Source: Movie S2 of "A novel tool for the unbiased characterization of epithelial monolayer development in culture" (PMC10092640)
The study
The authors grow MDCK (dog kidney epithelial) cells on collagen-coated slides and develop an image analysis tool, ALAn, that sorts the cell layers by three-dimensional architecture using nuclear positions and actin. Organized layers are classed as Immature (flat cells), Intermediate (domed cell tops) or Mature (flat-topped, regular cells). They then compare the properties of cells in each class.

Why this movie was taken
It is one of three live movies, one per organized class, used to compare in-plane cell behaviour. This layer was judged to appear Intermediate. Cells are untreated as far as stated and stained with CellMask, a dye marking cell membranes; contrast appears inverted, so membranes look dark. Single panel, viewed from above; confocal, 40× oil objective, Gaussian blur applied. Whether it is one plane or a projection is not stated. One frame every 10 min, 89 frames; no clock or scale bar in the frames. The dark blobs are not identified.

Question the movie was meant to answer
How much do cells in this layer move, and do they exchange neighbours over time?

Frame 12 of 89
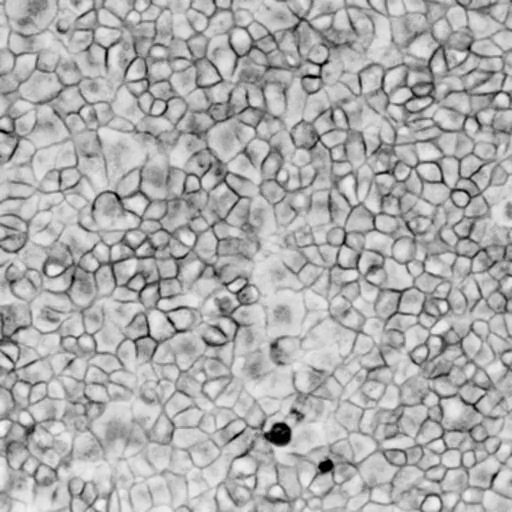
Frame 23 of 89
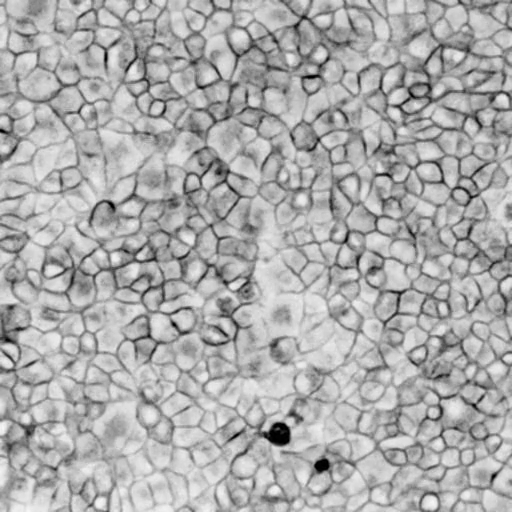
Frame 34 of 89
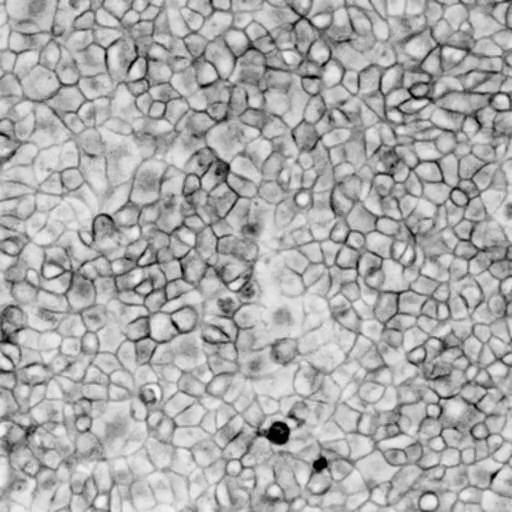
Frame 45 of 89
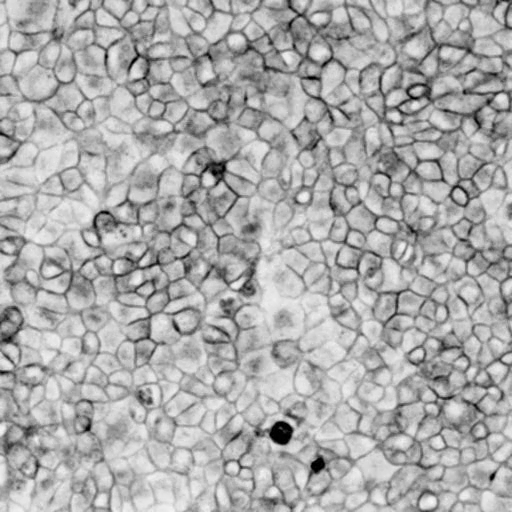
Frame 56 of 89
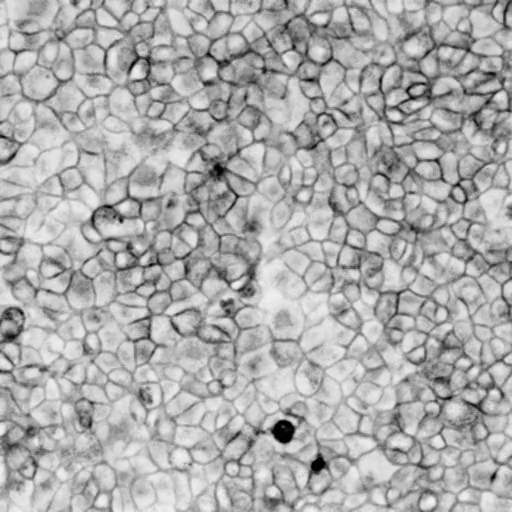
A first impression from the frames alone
Two rounded cells each become three cells. Seen and recorded in the notes: a rounded cell becomes triangular or three-lobed, then shows three small round profiles meeting at one point within 10 to 20 minutes. At least twelve divisions were counted, so two three-way events is a high share for a layer treated as a normal epithelium. Established: extra spindle poles cause such divisions, and confinement raises their frequency in HeLa cells. Inference: crowding under domed neighbours, tetraploid parents with extra centrosomes, or light and dye stress could each be responsible. If this depends on layer class, division errors would be an unreported feature of maturation.

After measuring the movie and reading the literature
Two kidney cells each split into three
In one filmed sheet of dog kidney cells, 2 of 13 clearly seen divisions split one round cell into three instead of two, and in one of those two the walls between the new cells later faded, which may or may not mean that they merged again.

What cannot be settled comes first: the file has no chromatin or centrosome label, no z-stack and no light or dye control, so why the cells divided in three is untested, and so is whether daughters later fused.

What is seen is clear. In this Intermediate MDCK movie, 2 of 13 divisions in full view were three-way. In the first, a round cell became triangular at frame 26 and held three round profiles meeting at a point by frame 27. Their areas sum to 1.04 times the parent's, and the neighbouring bright cell was present before and after. The second became three-lobed at frame 47 and showed three profiles at frame 48. It is less clean: the areas sum to 1.29 times the parent's and one daughter overlaps a neighbour.

A change detector recovered both events unprompted, with 11 two-way divisions after review by one unblinded reader. The share, 15%, has an interval of 2-45%. Published backgrounds near 1% come from other cell lines, so an excess in MDCK is not established. The Mature movie gave seven divisions and the low-contrast Immature movie one, all two-way. The difference is not significant (p = 0.50) and the search was less deep there, so a link to layer class is not supported.

The proposed causes cannot be separated. The parents were not unusually large (501 and 408 against 321-509 px2) and did not stay rounded unusually long.

In the first event only, walls between daughters faded over eight to ten hours, to 24%, 22% and 34% of their starting contrast, while walls to outside neighbours largely persisted. Against re-fusion, all five two-way walls measured also weakened, and one fell to 36%, the same as the third wall. Two walls fell below every control. Re-fusion and drift out of the imaged plane are about equally likely.

The source paper uses this movie for neighbour exchange and image correlation. Its searched text, Figure 4 and Supplemental Figure 2 show no three-way division. The nearest known result is squeezed HeLa cells that make three to five daughters, some of which re-fuse. What is left as new is a small case in one untreated MDCK sheet. The original z-stacks would test wall loss; a chromatin label and a larger count across classes and light doses would test the rest.

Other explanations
1. Third profile is a neighbour pushed into view: against, neighbours are tracked through the event and T1 daughters sum to 1.04 of the parent. For, in T2, the sum is 1.29 and the lower-right daughter overlaps a neighbour. About 0.05 for T1, 0.12 for T2.
2. Two-way division plus a bleb or fragment: against, T1 profiles are near equal and last tens of frames; T2's smallest is 124 px2 and fades from view by about frame 78. About 0.03.
3. Two successive two-way divisions: against, T1 goes from one to three within one 10-min interval. About 0.01.
4. Wall fading in T1 is loss from the imaged plane or loss of dye contrast: for, all 5 two-way walls weakened too, one to 36% of its start, like T1's third wall, and the plane or projection is unstated. Against, two T1 walls fell below every control and the outer walls of the same cells persist. About 0.5.
5. Division errors depend on layer class: not supported, not excluded; 2/13 versus 0/8, p = 0.50.
6. Prolonged mitosis: T1 and T2 look round for about 10-12 frames, but some two-way cells look round as long or longer.

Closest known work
Nearest: PMC3382600 (passages opened). HeLa cells squeezed to 3-7 um make three to five daughters, up to about 50% of divisions at high confinement, under 1% unconfined, and daughters sometimes re-fuse. Same: three-way cleavage and possible re-fusion. Differs: cancer line and imposed confinement. Left as new: 2 of 13 divisions in one untreated MDCK sheet, with possible re-fusion in 1 of 2.
PMC2289843 (passages opened): tripolar mitoses in cancer lines and HEK293 (1% multipolar), with chromosome segregation; no epithelial sheet.
PMC6721694 (passages opened): heat stress, fusion and failed cytokinesis lead to multipolar division in cancer lines.
PMC10729819 (passages opened): low-density MCF-10A with CellMask and Hoechst has delayed mitosis and missegregation; the returned passages report no three-way cleavage.
PMC4696517 (keyword search only): MDCK mitosis between pillars; no match for multipolar, tripolar or three daughter.

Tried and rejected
Parent enlargement: T1 and T2 lie inside the two-way range. Prolonged rounding: circularity did not separate three-way from two-way cells; two two-way fits (frames 10, 53) were unusable. Class comparison: p = 0.50, unequal search effort. Other three-way candidates (frames 24, 55, 56) resolve as two-way in longer strips. Fusion of T2's lower-right daughter with its neighbour: dropped, the double outline reappears by frame 89. T2's left daughter fades from view; its fate is unknown and T2's walls were not measured. Two-way wall controls use hand-placed centres and cover 28-62 frames, so they are approximate and not time-matched; 5 of 11 pairs were measured.

